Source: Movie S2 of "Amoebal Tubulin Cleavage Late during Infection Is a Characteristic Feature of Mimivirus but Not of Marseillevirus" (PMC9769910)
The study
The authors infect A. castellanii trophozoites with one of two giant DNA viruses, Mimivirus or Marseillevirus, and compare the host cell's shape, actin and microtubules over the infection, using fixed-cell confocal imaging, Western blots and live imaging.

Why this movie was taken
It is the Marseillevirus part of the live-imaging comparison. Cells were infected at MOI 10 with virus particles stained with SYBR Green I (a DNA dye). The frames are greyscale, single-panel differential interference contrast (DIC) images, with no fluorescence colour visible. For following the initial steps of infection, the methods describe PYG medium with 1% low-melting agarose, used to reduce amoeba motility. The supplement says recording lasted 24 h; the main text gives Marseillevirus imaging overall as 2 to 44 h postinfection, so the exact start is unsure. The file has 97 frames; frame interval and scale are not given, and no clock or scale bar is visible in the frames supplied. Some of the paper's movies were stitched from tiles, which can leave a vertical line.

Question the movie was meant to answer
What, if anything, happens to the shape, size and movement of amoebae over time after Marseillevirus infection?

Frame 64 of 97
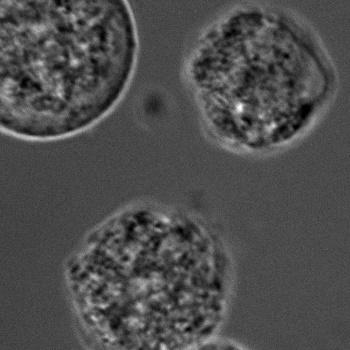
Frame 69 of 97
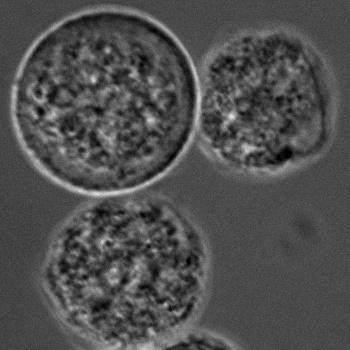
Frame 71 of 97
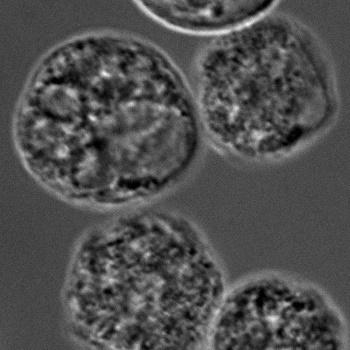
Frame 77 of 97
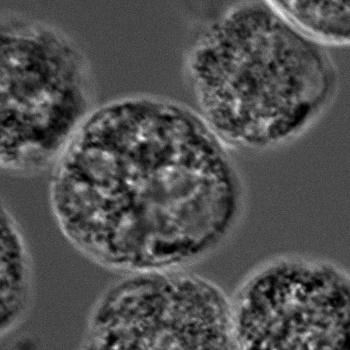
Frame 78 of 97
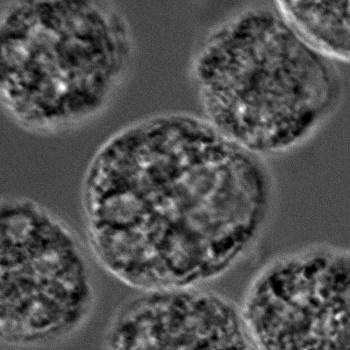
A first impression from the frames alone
Cytoplasm appears mechanically arrested while cells remain loose enough to roll. Seen: in three cells the granules, dark bodies and smooth regions hold nearly fixed relative positions over many frames, yet the whole patterns turn together. Known: feeding Acanthamoeba normally shows active streaming and organelle movement. Inference: cell-substrate adhesion and bulk cytoplasmic flow may be lost together, perhaps by cytoskeletal caging, gelation around a factory, or energy loss. If 24 h spans the file evenly, the layouts persist for hours, but the interval is not given. The cells could also simply be dying or dead.

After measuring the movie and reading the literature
Infected amoebae rock with their contents held still
After Marseillevirus-infected amoebae round up, the granules in many frame-to-frame comparisons keep nearly the same arrangement while the whole cell rocks and turns, but no uninfected or dead cells were filmed, so neither the virus nor a particular mechanism can be named as the cause.

The decisive controls are missing: no mock-infected, killed or fast-imaged cells were filmed. So what follows shows a pattern, not its cause.

A feeding Acanthamoeba moves its granules actively, largely through myosin II (PMC5155589). I asked whether the inside of Marseillevirus-infected cells stops while the cells stay free to roll. I matched each cell interior to the next frame over every rotation and shift. From frame 28, about 109 of 135 cell-pairs matched above 0.6, where the null is typically 0.22-0.24, and about 63 of those had also turned by 8 degrees or more. Neighbours turned by different amounts, so this is not a repeated frame or moving stage. Spread cells in frames 1-16 did not match (0.23 against 0.21), but they also crawl and change shape, so they are a poor control for streaming.

The named cells hold up in part. The crescent cell matched its frame-58 layout in 17 of 21 later frames, and when it looked different at 68 and 70 the old layout was back at 69. The large cell matched in 6 of 7 frames to 78, but its continuity past the field change at 80 was not shown. The smaller cell held over 88-92 and weakened to 0.49-0.62 by 93-95. Other cells count against a general claim: the upper-right cell matched its first layout in 2 of 29 frames and the lower cell in 3 of 12, and an upper-left cell lost its pattern over 68-71. Tilting may explain some losses; I cannot show it for all.

Other movies help little. Round cells late in Movie S1 are stable but never turn, and the film looks cut into bursts; Movie S5 has a high null.

My preferred reading, about 0.5, is strongly reduced active transport in live, loosely attached cells. Death is the main rival. Actin loss alone is unlikely, since latrunculin-treated amoebae detach yet keep flowing inside, while blebbistatin nearly stops motion; neither was tested in infected cells. Fig 3A suggests about 8 min per frame, but its 7 h still precedes its 6 h still in the movie, so hours of arrest are not shown.

The paper reports rounding and actin depolymerisation and lists de-adhesion as known; interior arrest was not found in the passages read. Infected-cell rotation is known for other giant viruses (PMC8552732). What remains new is the rigidly turning interior in these cells. Fast imaging of infected, mock-infected, killed and myosin-inhibited cells with a viability dye would settle it.

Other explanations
1. Dead or dying cells: about 0.25. For: no viability marker; the crescent cell is unchanged over many frames. Against: the source reports vesicle release only at 20-30 h and none of the three is seen bursting. Neither settles it.
2. Ordinary rounded, stressed or agarose-held Acanthamoeba, not specific to virus: about 0.15. For: no mock-infected movie. Against: only the early frames, which are confounded by crawling and shape change.
3. Frames too close in time for contents to move: about 0.1. For: S1 has burst-like jumps; Fig 3A hours disagree with frame order. Against: floating debris differs between neighbouring frames (by eye, not measured) and cells move by up to tens of pixels.
4. Actin loss alone: unlikely as a full account, because latrunculin A-treated amoebae stop crawling and many detach, yet interior flow continues. That is drug evidence, not a test in infected cells.
5. Duplicate frames, fixed pattern or registration artefact: below 0.03 (independent rotations, low null).

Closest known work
Nearest: PMC5155589 (passages opened), particle tracking in uninfected A. castellanii. Same: species and interior motion; blebbistatin nearly abolishes motion and at higher dose detaches cells, so arrest with detachment is already known in this amoeba. Differs: drugs, no virus, seconds-long tracks; latrunculin A and nocodazole did not stop motion.
PMC8552732 (passages opened): giant-virus-infected A. castellanii, including kyotovirus (Marseilleviridae). Same: rounding, reduced motility, whole-cell rotation for over 30 min. Differs: rotation reported for medusavirus and pandoravirus, continuous rather than rocking; outlines and trajectories, no interior rigidity in the passages read.
PMC10100661 (passages opened): nucleus and vacuole morphology in infected cells; no motion tracking in those passages.
PMC4850707 (passages opened): energy- and pH-dependent loss of particle mobility in yeasts and Dictyostelium; no virus.
Abstract only: PMC6988830, PMC4811765.
What is left as new: a measured, rigidly turning interior in rounded cells from a Marseillevirus infection. Its link to the virus is untested.

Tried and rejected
Wide-search tracking of the crescent cell slipped at frame 71; later values discarded and replaced by the chain-based run. A hand-placed Movie S1 track on a motile cell had a null of 0.62 and seemed locked to background; replaced by segmented cells. Reading frames 68 and 70 as mixing was set aside because frame 69 returned to the earlier layout. Converting frames to hours was rejected because Fig 3A labels and frame order disagree. The earlier wording that 'most rounded cells' are arrested was dropped: cell-pairs were counted, not distinct cells, and two of four long-lag cells did not hold their layout. The early frames were dropped as a clean control for streaming.

